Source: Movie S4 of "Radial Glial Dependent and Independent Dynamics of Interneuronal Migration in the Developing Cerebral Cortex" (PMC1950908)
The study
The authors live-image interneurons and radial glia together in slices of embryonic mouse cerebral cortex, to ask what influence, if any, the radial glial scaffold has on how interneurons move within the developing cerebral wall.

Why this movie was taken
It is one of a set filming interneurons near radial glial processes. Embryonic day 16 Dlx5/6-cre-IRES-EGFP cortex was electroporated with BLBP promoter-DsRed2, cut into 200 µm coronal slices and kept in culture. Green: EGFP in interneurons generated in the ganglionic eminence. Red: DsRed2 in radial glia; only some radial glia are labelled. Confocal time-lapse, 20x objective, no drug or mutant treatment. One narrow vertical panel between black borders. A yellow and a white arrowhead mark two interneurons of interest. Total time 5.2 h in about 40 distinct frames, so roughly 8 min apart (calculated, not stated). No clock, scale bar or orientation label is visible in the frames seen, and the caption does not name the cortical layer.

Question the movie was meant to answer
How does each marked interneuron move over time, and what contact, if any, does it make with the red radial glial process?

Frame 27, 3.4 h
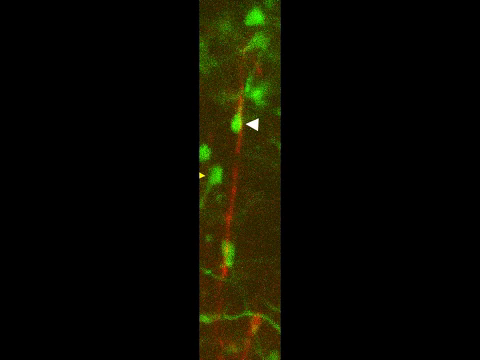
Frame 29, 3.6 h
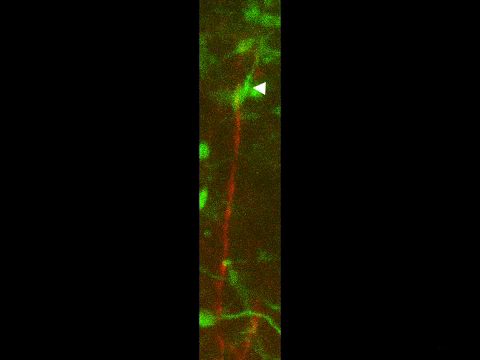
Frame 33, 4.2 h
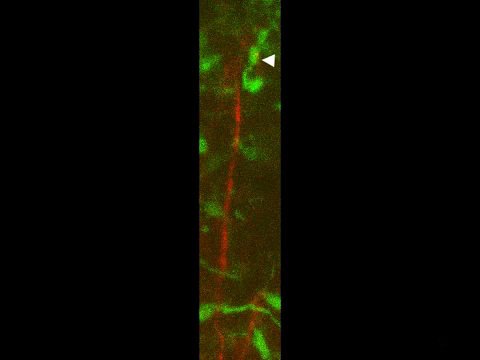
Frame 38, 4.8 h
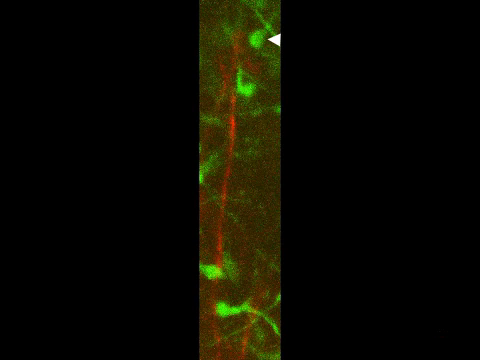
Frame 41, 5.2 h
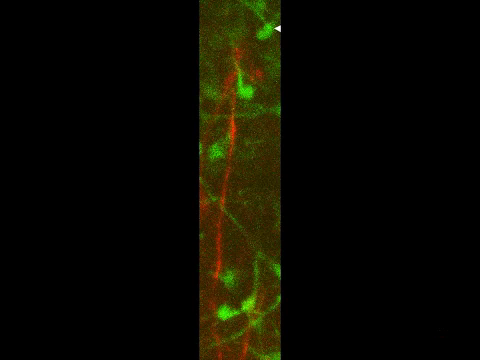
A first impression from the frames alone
Two interneurons meet on the fibre: the crossing one withdraws and the tracking one slows. Seen: a faint interneuron moves along the fibre by large steps (4.5-4.8 h) and reaches the level of a crossing process that has swollen on the far side of the fibre (4.7 h). In the next frame the far-side thickening is gone and a bright soma lies on the near side; it then leaves the way it came. The tracking cell advances much less by 4.9-5.2 h and rounds up. The notes describe these as separate events. Inference: this could be contact repulsion between migrating interneurons, or competition for one stretch of fibre. The two marked cells that passed at 2.9 h kept a gap from one another, so true contact may be what differs. Caution: the whole field shifts sideways between 4.7 and 4.8 h, and several strands appear at once, so a change of focal plane could exaggerate the withdrawal.

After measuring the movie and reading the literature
Crossing interneuron probably moves on, not repelled
In one encounter between two migrating nerve cells, the cell that seems to pull back is more likely just jumping forward along a thread it had already laid across the fibre, while the other cell pauses as such cells normally do.

What cannot be tested comes first: the movie has one plane and one encounter, so neither contact between these two cells nor its cause can be shown.

Within that limit, the reader saw two real events. A faint interneuron comes down the glial fibre in steps of about 16-20 px after drift correction, then slows to about 1-4 px and rounds up. Across its path, a thickening in frame 37 gives way to a soma on the left in frame 38, which then leaves the panel. Drift of about 4 px does not explain that.

The reader called this a withdrawal. I think it is more likely forward movement. For about ten frames a blurred patch to the right of the fibre brightens, from 2.5 to 12.4 above background and then 37.3, while a box just above it stays flat; it collapses as the soma appears on the left. In frame 37 the strand at the left edge is thin, with no body about to enter. The simplest account is a soma on the right, out of focus, jumping along a leading process that already crossed the fibre. Movie S3 shows this openly in one cell: process across the fibre first, then the body crossing it between two frames and leaving left.

Three measurements do not help this account. The sharp end of the strand creeps right by about 8 px over frames 30-36, as a process growing from the left would. The patch does not return fully to background. The thresholded signal doubles between frames 37 and 38, so I cannot prove that swelling and soma are one cell. I therefore put the account at about 75%.

The slowing needs no encounter. An earlier cell on this fibre stepped 41, 23 and 3 px, rounded, and then moved on past the same strand. It paused about a soma length higher, so the match is in behaviour, not exact place. Interneurons normally wait about 31 min between nuclear jumps, longer than the three slow steps filmed.

The paper describes swellings, soma translocation and pausing on glia, and scores behaviour against glia only. I found no mention of this encounter. In three further movies, viewed but not exhaustively scored, I saw no encounter followed by retreat.

What remains is a modest possibility that one interneuron delays another on a fibre. The original z-stack would decide direction: a soma on the right before frame 37 supports me, one beyond the left edge refutes me.

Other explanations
Rivals 1 and 2 compete with the best explanation for the crossing cell (about 75/15/10). Rivals 3 and 4 concern the follower and can coexist with it.
1. Cell from the left extends a process, then soma enters and retreats left (repulsion or spontaneous reversal): about 15%. For: timing, sharp end creeping right about 8 px over frames 30-36 and 5 more at 37, swelling lost in one frame. Against: thin left edge in 37, then a soma would have to enter and reverse within one to two frames; blurred patch lies beyond the sharp end and precedes it; process and follower overlap 2-3 frames first.
2. Mainly focus change or two different cells: about 10%. For: single plane, shift at 37-38, new strands, doubled signal. Against: soma exits progressively over 38-41.
3. The follower is held up by the crossing process or soma: about 15%. For: it stops beside the strand; the earlier cell also paused above it. Against: 31 min is a normal pause; only three slow steps before the movie ends.
4. A glial cue stalls cells there: about 10%; two cells cannot test it. The paper reports pausing on glial strands in 16.2%.

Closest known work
Nearest: PMC7642122 (opened at passages). Control cortical interneurons: swelling 13.1 um ahead of soma lasting 11.3 min, 2.5 translocations/h, 31.2 min between them. Same: swelling, jump, pause. Differs: no encounter, no glial fibre.
PMC1950908 (opened, source): same data, swellings, translocation, pausing on glia; this encounter not described.
PMC5847171 (opened at passages): intrinsic control of pausing; no encounters scored in the passages read.
PMC8152951 (opened at passages): adult spacing argues against generic interneuron-interneuron repulsion but allows it within subclasses; static, not migration.
PMC4396449 (opened at passages): review; passages concern guidance-molecule repulsion such as ephrin-A5/EphA4.
PMC4103172 (not opened, abstract): ephrin-B3/EphB1, tissue level.
Cajal-Retzius contact repulsion is a lead from memory; no direct paper found.
Left as new: nothing established; only an untested possibility that one interneuron's process delays another on a fibre.

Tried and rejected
Drift alone: rejected by size. Repeated frame at 37-38: rejected. Near-right ROI of a check: withdrawn as main evidence because the follower's process enters it; replaced by the separated boxes of a check. Same-cell proof by integrated signal: inconclusive. Growth direction from the sharp end: favours the rival. Debris spot for y drift: partly clipped, replaced. In a check, S3 tracking before frame 52 mixes two touching cells and is not used; the tracker may also pick the swelling rather than the nucleus in frames 55-56. Movie S6 gave no matched encounter. In S7 a cell passes below the paused blue-marked cell without retreat, contact unproven. My earlier claim that the two pauses were at nearly the same place was too strong and is narrowed.

